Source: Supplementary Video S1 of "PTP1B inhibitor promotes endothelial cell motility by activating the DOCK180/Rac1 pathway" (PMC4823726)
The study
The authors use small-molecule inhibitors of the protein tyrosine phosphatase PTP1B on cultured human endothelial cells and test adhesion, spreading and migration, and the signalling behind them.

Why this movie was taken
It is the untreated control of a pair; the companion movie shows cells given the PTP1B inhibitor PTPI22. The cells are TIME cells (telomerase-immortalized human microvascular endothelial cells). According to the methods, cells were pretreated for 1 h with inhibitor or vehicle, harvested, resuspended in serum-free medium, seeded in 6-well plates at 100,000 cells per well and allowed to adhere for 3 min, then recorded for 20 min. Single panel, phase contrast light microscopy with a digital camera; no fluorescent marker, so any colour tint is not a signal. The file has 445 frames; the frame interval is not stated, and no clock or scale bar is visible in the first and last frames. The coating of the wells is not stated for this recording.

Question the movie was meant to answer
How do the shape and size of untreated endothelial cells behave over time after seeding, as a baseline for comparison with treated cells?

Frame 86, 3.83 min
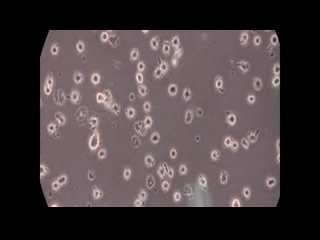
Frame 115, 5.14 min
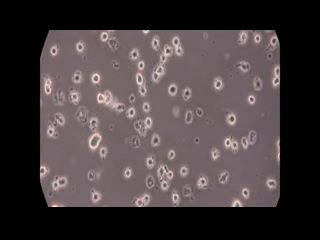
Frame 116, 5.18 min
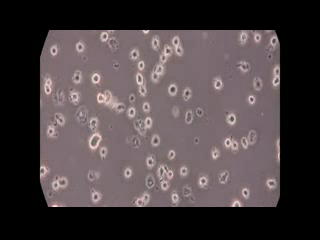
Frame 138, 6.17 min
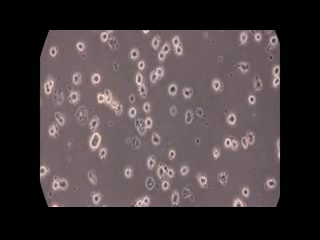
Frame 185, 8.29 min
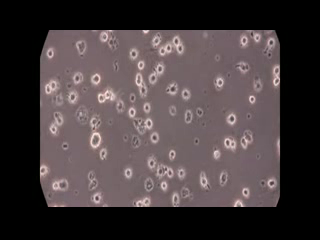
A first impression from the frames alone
A cell-free dark fragment settles and keeps changing shape in place for about 16 min. A faint blur at 3.83 to 3.96 min sharpens by 4.55 min into a dark, thin body about as long as a cell is wide, with no ring-like cell body. It barely moves, but its shape keeps changing: comma (5.14), slanted rod (6.26 to 6.85), wavy strip (8.29), bent strip (9.68), arc (11.40), bead with tail (13.11 to 14.82), compact oval (16.49), lobed (17.12), arch (18.24) and curved strip (20.00). The notes do not follow it. Passive debris should rock or drift without shortening and lobing. An attached cell fragment with working contractile cortex could do this, and other work describes large shed vesicles that bleb by themselves. A flexible strip tethered at one end and turning in depth, or a microbe, remains possible.

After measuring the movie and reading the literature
A settling dark strip that keeps changing outline
In the untreated-cell movie one thin dark body sinks to the dish floor and for 16 minutes changes outline between comma, rod, S, speck and arch, but the recording cannot tell whether it bends by itself or simply turns over slowly like loose debris.

Whether this body moves by itself is untested: nothing is stained, no inhibitor or fixed sample exists, and the one image test that might separate bending from turning did not decide. What follows concerns one body in one movie.

Freshly harvested endothelial cells come with loose pieces, and this control movie shows many dark specks sinking among the cells. One is unusual. A thin dark body about as long as a cell is wide settles alone in a cell-free gap at about 4 min and stays to the end. It arrives as a bright out-of-focus blur and darkens within about ten frames. It then passes through comma, rod, S, long strip, bead with tail, compact oval, arch and hooked strip, much as the first reader wrote.

The change is seen, not inferred. Pixels are not square, since round cells appear 1.31 times taller than wide. After correction the visible span still goes from 1.7 to 9.5 px across 37 key frames, while a settled dot and a small rod in the treated movie stay mostly within 3-6 px. Changes are smooth over minutes and stage drift is at most 0.3 px. In-plane turning does not make distant frames match: median correlation 0.69, against 0.95 a few frames apart. A two-bead body in the treated movie gives 0.79, with overlapping range.

The cause is undecided. A bent strip turning over in depth also shortens, hooks and straightens, and one fixed curved strip with free orientation fits all 37 frames with mean error near 0.3 px. That meets the first reader's own condition for doubt. It is a weak test, because simulated bending bodies fit nearly as well. With turning speed limited, the real body fits worse than 4 of 4 simulated rigid tumblers and about as badly as 3 simulated bending ones. This speaks against simple tumbling, but the simulations omit defocus and compression.

Its drift is mixed evidence. It creeps left, like 20 of 28 loose dots and 0 of 9 tracked cells, but it is slower than 24 of those 28 dots, so it is probably held at the floor. The best account remains debris: a curved, perhaps pliable remnant, lightly held and passively turned. A contractile fragment or, less likely, a microbe remains possible. The treated movie has no clear second example (0 of 1), only a smaller turning rod and changing pieces beside cells.

The source paper passages, supplement and Figures 1, 3, 4 and 6 do not report it; Figure 1C shows free dark specks without comment. The nearest paper opened describes blebbisomes, which are organelle-filled and bleb for days.

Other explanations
1. Detached cell fragment with a working actomyosin cortex: about 22%. For: slow smooth changes; rotation-limited fit worse than 4 of 4 rigid simulations; slower drift than most dots, so likely attached. Against: no bleb-like outgrowth and retraction resolved; no energy or myosin test.
2. Flexible strip tethered at one end and moved passively by convection or thermal motion: included in the 60%. For: small frame steps (0.10-0.14 px), sustained compact phase, slow drift. Against: no tether resolved.
3. Microbe: about 8%. For: thin bent form. Against: cell-scale length, no swimming or growth seen. Not excluded.
4. Folded sheet, ghost or dying-cell remnant of other kind: about 10%; same data, no separate test.
5. Compression, focus or display artefact as the sole cause: rejected; shapes persist over tens of frames and evolve smoothly.

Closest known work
PMC11906356 (opened): blebbisomes, 5-20 um nucleus-free vesicles left after myosin-driven retraction, blebbing for at least 72-96 h. Same: free body near cell size changing outline. Differs: they are vesicles with repeated blebs, identified by organelles and drug response; this is a thin strip arriving from suspension, no blebs resolved, nothing stained. 
Not opened (abstract only): PMC4552846, anucleate fragments cut from Dictyostelium and leukocytes bleb; differs in cell and cutting. PMC5206284, model of flat attached lamellipodial fragments switching between still and moving; differs in form. PMC12540046, commentary on blebbisomes. 
Eight of my searches sought such bodies or their motion; none returned such a strip in freshly seeded endothelial cells. What is left as new is one unlabelled description.

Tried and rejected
Plain threshold tracking: body broke into beads, length jumped; replaced by halo footprint and core centrelines. Darkness conservation as a test of tilt: unusable because of phase halo and segmentation losses. Free rigid-curve fit: fits, but the power test showed it also fits simulated bending. Rotation-limited fit: leans to bending, undecided. First S2 pair tracker jumped to neighbours; redone in a check. Candidate repeats from a check mostly cell parts or clutter. 'Drifts like typical debris', from my first draft: narrowed, since it is slower than 24 of 28 loose dots. The dot and cell drift counts are themselves limited: only 9 S1 cells were linked throughout.

